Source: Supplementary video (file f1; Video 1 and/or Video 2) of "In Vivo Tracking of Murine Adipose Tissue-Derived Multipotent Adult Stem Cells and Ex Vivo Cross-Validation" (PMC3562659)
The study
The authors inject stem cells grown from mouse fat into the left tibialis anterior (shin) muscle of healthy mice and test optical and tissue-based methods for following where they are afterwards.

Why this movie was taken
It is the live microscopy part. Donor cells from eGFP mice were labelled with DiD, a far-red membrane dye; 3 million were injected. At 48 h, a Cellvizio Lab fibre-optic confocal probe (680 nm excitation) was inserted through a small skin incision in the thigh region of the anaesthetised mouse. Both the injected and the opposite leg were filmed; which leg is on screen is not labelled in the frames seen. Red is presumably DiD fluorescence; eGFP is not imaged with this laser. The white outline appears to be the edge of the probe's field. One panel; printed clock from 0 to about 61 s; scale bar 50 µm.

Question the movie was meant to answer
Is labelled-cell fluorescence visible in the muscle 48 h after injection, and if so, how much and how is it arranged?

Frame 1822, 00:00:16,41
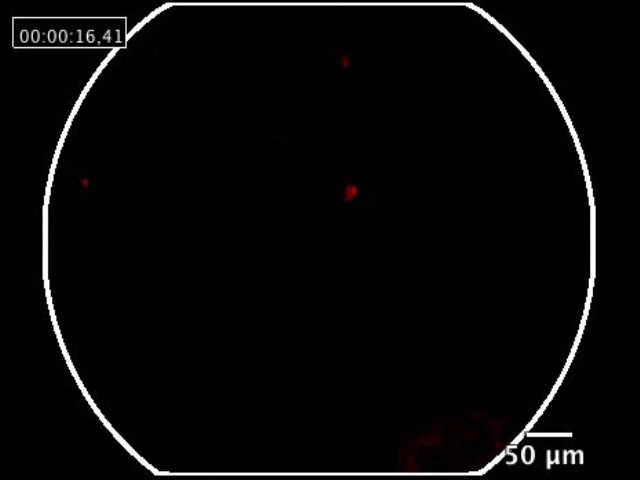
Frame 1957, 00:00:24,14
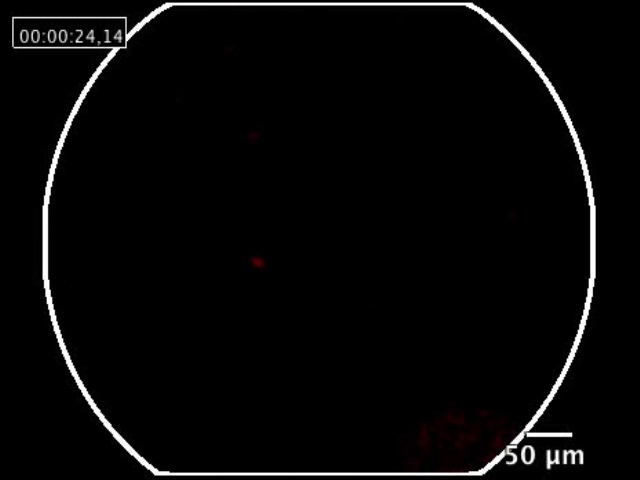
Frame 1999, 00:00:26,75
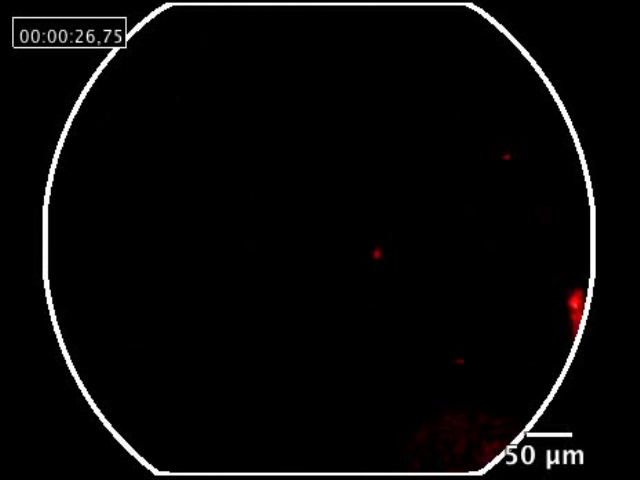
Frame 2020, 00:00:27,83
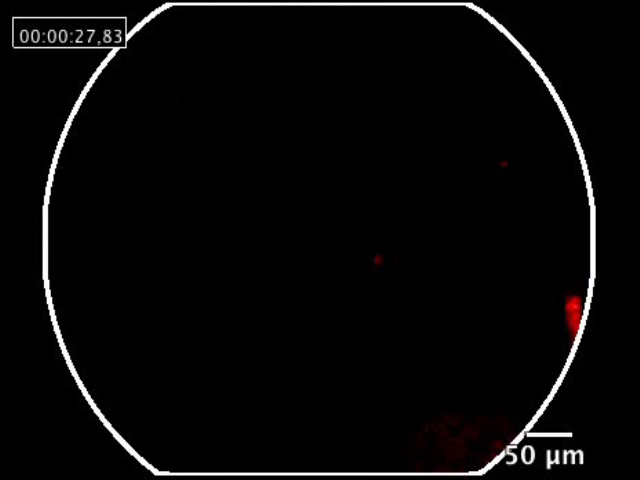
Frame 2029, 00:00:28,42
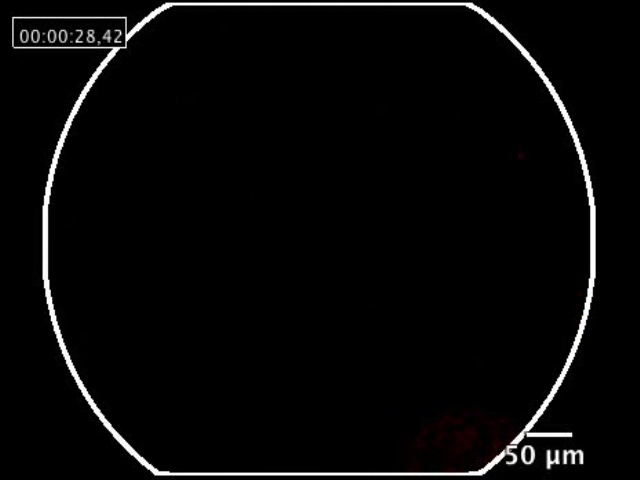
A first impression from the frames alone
Discrete cell-sized DiD-like bodies in a leg that received no cells. Seen: bright compact bodies, mostly 10-20 µm, recur from about 14 s to the end. They move with the tissue, unlike the fixed patch, and some are sharp and bright (17.6, 40-43.5 and 44-47.6 s). Known: intramuscular grafts mostly stay local, and DiD can pass between cells. Inference: strayed donor cells or phagocytes carrying donor membrane are possible at 48 h. So are carry-over on the probe and autofluorescent hair, skin or fat. The probe enters through the thigh while the graft was in the shin muscle, so the sampled layer may be fascia or fat rather than muscle. The supposedly negative leg is not empty, which matters for how the control is read.

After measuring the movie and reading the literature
Red cell-sized spots in the uninjected leg
In one film of a leg that got no stem cells, small far-red spots up to about cell size really appear two days later; the authors already report them as migrated stem cells, but this film cannot tell those from host cells carrying the dye, material on the probe, or tissue glow.

What was not tested comes first: nothing here identifies the bodies. The film has one far-red channel, no host marker, no eGFP and no uninjected mouse, and Methods give neither leg order nor probe cleaning.

The bodies themselves are real. Title cards name this segment the contralateral leg at 48 hours. Bodies were found in 153 of 225 sampled frames, while the area outside the probe field never passed 19 grey levels. They start at about 9-12 s, and two details of the first reading need narrowing. Only 46% of detections are 10-20 µm across; the median is 9.9 µm, though bright ones have a median of 15 µm. And movement with the tissue is weak: in 80 consecutive pairs, two bodies moved together in 11 at a loose tolerance and 3 at a strict one, most others being still or unmatched. That exceeds chance (10 and 3 of 3649), but does not exclude loose material under the probe.

The probe does collect debris. In Video 1 several spots stay on the same pixels through three successive segments; in Video 2 a patch keeps its place with a stable averaged pattern within segments. Against simple carry-over, Video 1's spots are absent from Video 2, and the patch area was dark in 9 of 269 Video 1 frames.

The paper's other data favour some real DiD in this leg: whole-leg signal peaks at 48 h and its lifetime, 1.56 ns, resembles labelled cells rather than control tissue. They do not show intact stem cells in this film. The liver is brightest at 48 h yet has no eGFP DNA at 7 days; contralateral fat has none and contralateral shin muscle a few copies per 100,000. This last result favours the authors, at another time and site. Dye-labelled fat stem cells elsewhere left much label in macrophages, and a review finds no systemic spread of intramuscular MSCs. I lean to dye carried by host cells or debris (40%), then contamination (25%), donor cells (20%) and autofluorescence (15%). None is demonstrated.

It is not new. The abstract, Results 3.4 and Figure 4b present these bodies, from this movie, as migrated cells. The leg was never their negative control, so that part of the framing is mistaken. What is left is a caution. Filming this leg first with a clean probe, filming an uninjected mouse and a killed-DiD-cell mouse, and staining the filmed site with anti-GFP and F4/80 would settle it.

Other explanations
1. Intact migrated donor cells (authors' reading), ~20%. For: eGFP DNA in contralateral tibialis anterior at 7 days, roughly 5-8 per 100,000 cells read off Fig. 5c. Against: contralateral fat and liver had none; sampled at 7 days in shin, while the probe entered at the thigh; no eGFP on these bodies. 6.5/mm² seems high for so rare a cell, but the site was operator-chosen (inference).
2. Carry-over on the probe or other contamination, ~25%. For: in Video 1 spots near (255,417), (379,283), (278,410), (548,341) stay on the same pixels in three successive segments. In Video 2 a patch keeps its place from the first frame; its averaged pattern is stable within each segment (half-half r 0.87-0.92) and partly shared between segments (0.42-0.78). Methods give no cleaning or leg order. Tissue co-motion is weak. Against: those Video 1 spots are absent in Video 2; the patch area is dark (<2) in 9 of 269 Video 1 frames, so the patch was not there then, or display scaling differs; no Video 2 body stays fixed through the film.
3. Autofluorescence (hair, skin, fat, iodine residue), ~15%. For: shaving, iodine, incision, no uninjected film. Against: black background and compact bodies; little autofluorescence expected at 680 nm (established knowledge).
4. Noise or compression: excluded.

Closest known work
PMC3562659 (opened): the same bodies, reported as migrated cells; nothing new is left in the observation. 
PMC4445497 (opened), nearest independent paper: DiI-labelled human adipose stem cells; label persists for 3 weeks, even from devitalized cells, much of it in Mac-2+ macrophages. Same: fat stem cells, carbocyanine dye. Differs: implantation site, human cells in mice. What remains is only the untested application to a distant leg. 
PMC8268414 (opened): review, no systemic spread after intramuscular MSCs. 
PMC5019474 (opened): probe confocal imaging of EGFP-MSCs with the PBS control lacking here; intravenous, tumour. 
PMC10353338 (search abstract only): DiI passes to host cells and labels dead cells in zebrafish.

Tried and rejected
Noise/compression: rejected by the out-of-field control. Repeated frames: none. Bodies as permanently stuck spots: rejected, none outside the patch in Video 2, while the same detector finds such spots in Video 1. Video 1's spots reappearing in Video 2: not found. 'Rigid co-motion with tissue' as firm evidence: withdrawn after the stricter test. Patch pattern: my frame-pair correlations were low (0.13-0.33) between segments and 0.47-0.81 within frames 1741-2291; averaging shows a stable pattern within segments, changed between them. Patch present in Video 1: dark in 9 of 269 frames, otherwise masked by tissue. Morphology crops were off-centre and not used.

